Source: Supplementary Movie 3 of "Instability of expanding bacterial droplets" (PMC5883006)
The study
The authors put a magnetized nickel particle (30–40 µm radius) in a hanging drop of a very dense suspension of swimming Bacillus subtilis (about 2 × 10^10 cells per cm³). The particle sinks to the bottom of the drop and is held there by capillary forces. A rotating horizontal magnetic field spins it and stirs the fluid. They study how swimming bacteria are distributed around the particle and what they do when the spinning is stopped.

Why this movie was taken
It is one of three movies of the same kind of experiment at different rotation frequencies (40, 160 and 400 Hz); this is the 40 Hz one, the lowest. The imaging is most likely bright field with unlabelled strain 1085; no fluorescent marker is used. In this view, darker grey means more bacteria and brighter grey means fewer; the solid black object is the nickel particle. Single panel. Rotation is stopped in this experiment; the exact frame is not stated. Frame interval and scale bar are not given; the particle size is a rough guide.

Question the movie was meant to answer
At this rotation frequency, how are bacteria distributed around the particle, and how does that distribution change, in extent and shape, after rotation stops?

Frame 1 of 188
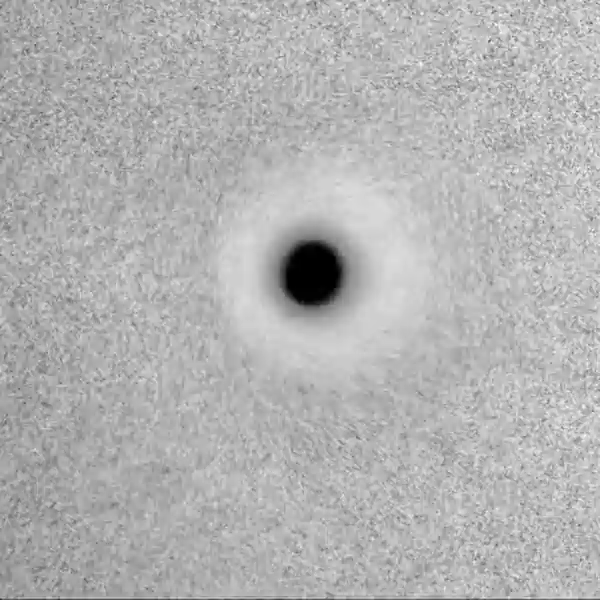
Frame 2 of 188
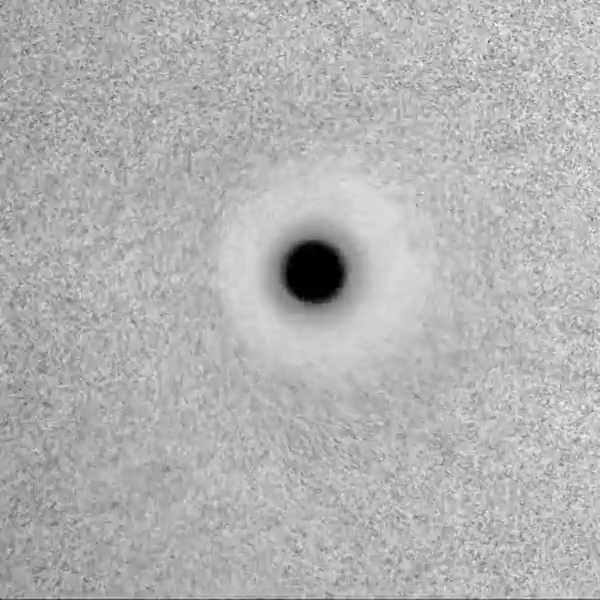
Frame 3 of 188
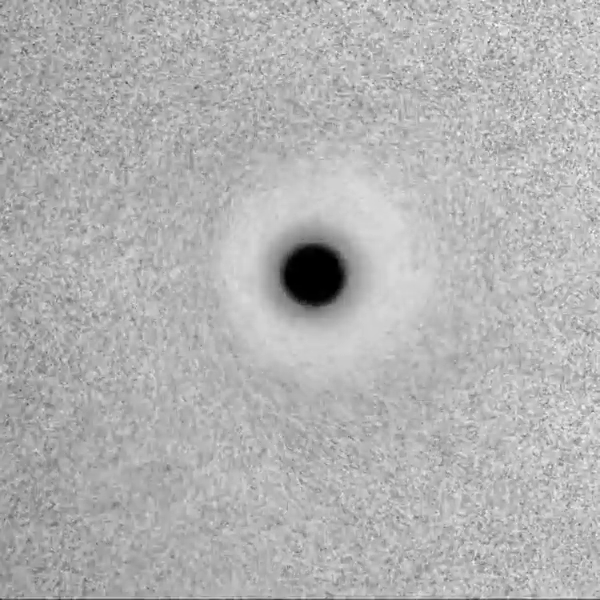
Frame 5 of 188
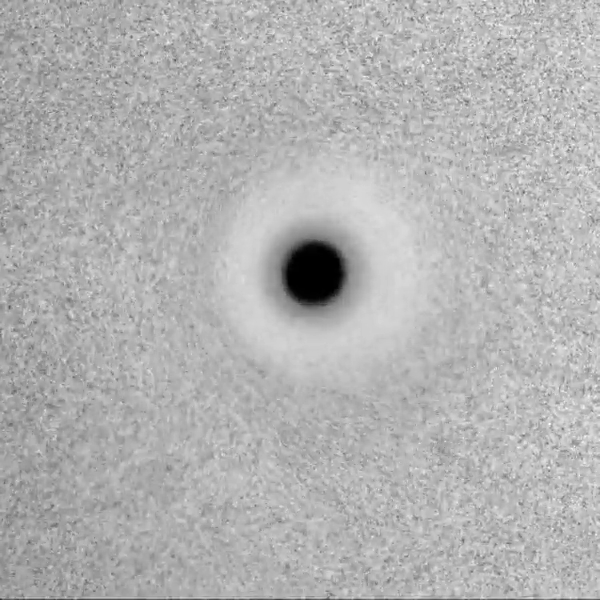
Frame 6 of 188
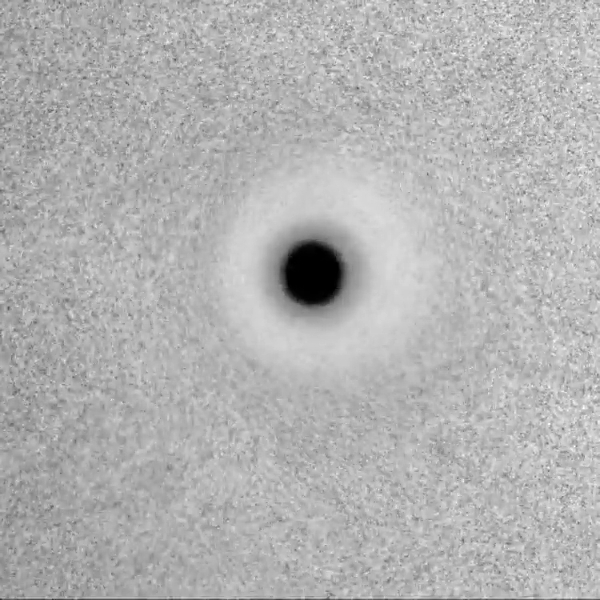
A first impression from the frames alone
Cells gather at the particle inside a zone they are depleted from. The frames show a non-monotonic pattern held for about 120 frames: a dark collar at the particle, a pale zone to a little over three radii, then the dense suspension. When rotation stops the collar resolves into grains and lasts for tens of frames, so much of it is a layer of cells, not a shadow. The background mentions neither layer. Outward swimming of shear-aligned rods would explain the depletion but not a dense layer within it. Two guesses for the collar are trapping of rods in the strongest shear, and a secondary flow that draws fluid in along the spin axis. From the stated radius and 40 Hz, with water viscosity, the rotational Reynolds number is about 0.3, so a weak secondary flow is possible. The two layers may need different mechanisms.

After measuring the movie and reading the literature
Bacteria trapped beneath a spinning bead: already reported
A dark collar of bacteria does sit against the spinning particle inside a paler ring, but this trapped layer is the subject of the source paper, and trapping was counted at the same 40 Hz in an earlier paper.

The pattern is real and already reported. In 3 of 3 bright-field movies, one per frequency, a dark collar surrounds the spinning particle inside a pale ring. At 40 Hz, where there is one movie, brightness is about 138 at 38 px from the centre, crosses background (180) at 52-53 px, peaks at 207 near 75-82 px and returns to background by about four particle radii.

What is untested comes first: at 40 Hz no flow, live/dead or depth measurement was found, so the cause there is inferred from 160 and 400 Hz.

The collar is mainly cells. Its darkness does not change when spinning stops (153.8 at frame 118, 153.7 at frame 123), while its grain jumps from 3.6 to about 10.5, near that of the dense suspension; it then fades to 178 by frame 188. Two blur controls agree. Averaging the resting particle over a turn gives 178-180 at 44 px, against 157 spinning. The first spun-up frames at 160 and 400 Hz, before a collar has formed, give 175-176 there. A fixed shadow would not fade, and no collar exists before spinning in 2 of 2 other bright-field movies.

The first reader's reading is partly right. A layer of cells is supported. The secondary-flow guess is close to the authors' account: fluid inertia near a boundary makes a stagnation zone, and motile cells cross curved streamlines into it. Strong-shear trapping alone is weaker, since the 2016 paper links the shear-rich region to depletion. At 160 Hz live cells concentrate while dead cells stay uniform.

Evidence against a simple account: at 160 and 400 Hz the disk starts to darken within a few frames of spin-up, so flow or alignment optics may contribute early. The log-brightness sum does not balance between collar and depletion, but brightness is uncalibrated. I withdraw my earlier remark that the 40 Hz collar lacks an expanding front: the same measure misses the obvious expansion at 160 Hz.

Nothing here is new. The source paper describes halo and dark disk, says the disk shrinks at lower frequency and cites this movie, and plots the same non-monotonic profile in Fig. 2f. All five figures and the supplement were opened. The nearest other paper, PMC4814579, counts 90-100 trapped cells at 40 Hz and reports homogeneous killed cells. What remains is pixel numbers for one movie.

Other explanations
1. Motion blur of the lobed particle: rejected as the main cause by two controls; contributes the innermost few pixels. About 1%.
2. Fixed optical shadow or defocus: the collar fades with the particle still in view, and is absent before spinning in 2 of 2 other bright-field movies. About 2%.
3. Darkening by cell alignment rather than density: could relax gradually after the stop, so not fully excluded, and the fast onset at 160/400 Hz leaves room for it; but at 160 Hz fluorescence shows real concentration. About 5% as main cause, plausible as a minor part.
4. Trapping in the strongest shear alone (first reader's first guess): the 2016 paper links the shear-rich region to depletion. About 10%.
5. Passive inflow or centrifugation of any cell-sized body: dead cells stay uniform at 160 Hz; not tested at 40 Hz. About 3%.

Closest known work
PMC5883006 (source; text and all five figures opened): same two-layer pattern, same explanation, cites this movie. Differs: its image and density figures use 160 or 400 Hz or give no rate.
PMC4814579 (Rapid expulsion of microswimmers by a vortical flow, 2016; passages opened): nearest other work. Same kind of nickel particle and B. subtilis at 2-40 Hz; trapping inside the depletion zone, release on stopping, Table 1 with 90-100 trapped cells at 40 Hz and 65-70 at 20 Hz; killed cells stay homogeneous. Differs: lower density, and trapped cells were hidden by the particle until release.
Left as new: nothing beyond pixel numbers for one 40 Hz movie.

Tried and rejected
1. Withdrawn from my first report: that the 40 Hz collar fades without an expanding front. The half-level radius stays at 47-51 px at 40 Hz, but the same measure also fails to show expansion at 160 Hz (63 to 55-59 px), and at 400 Hz shows only 77 to 81 px before falling, although that expansion is plain by eye. The measure fails its positive control, so it says nothing about 40 Hz.
2. Log-brightness density balance: net value within 150 px negative throughout, about -2500 spinning and -1765 at frame 188. A visible surplus does not balance the depletion; brightness is uncalibrated and cells under the opaque particle are hidden, so not interpreted.
3. Blur as full cause: rejected.
4. Repeated frames: none in the main movie. OCT frames 1-20 have the same values and step at frame 21 (191 to 143), so it holds far fewer independent scans than 45.
5. Literature searches in checks gave nothing closer.

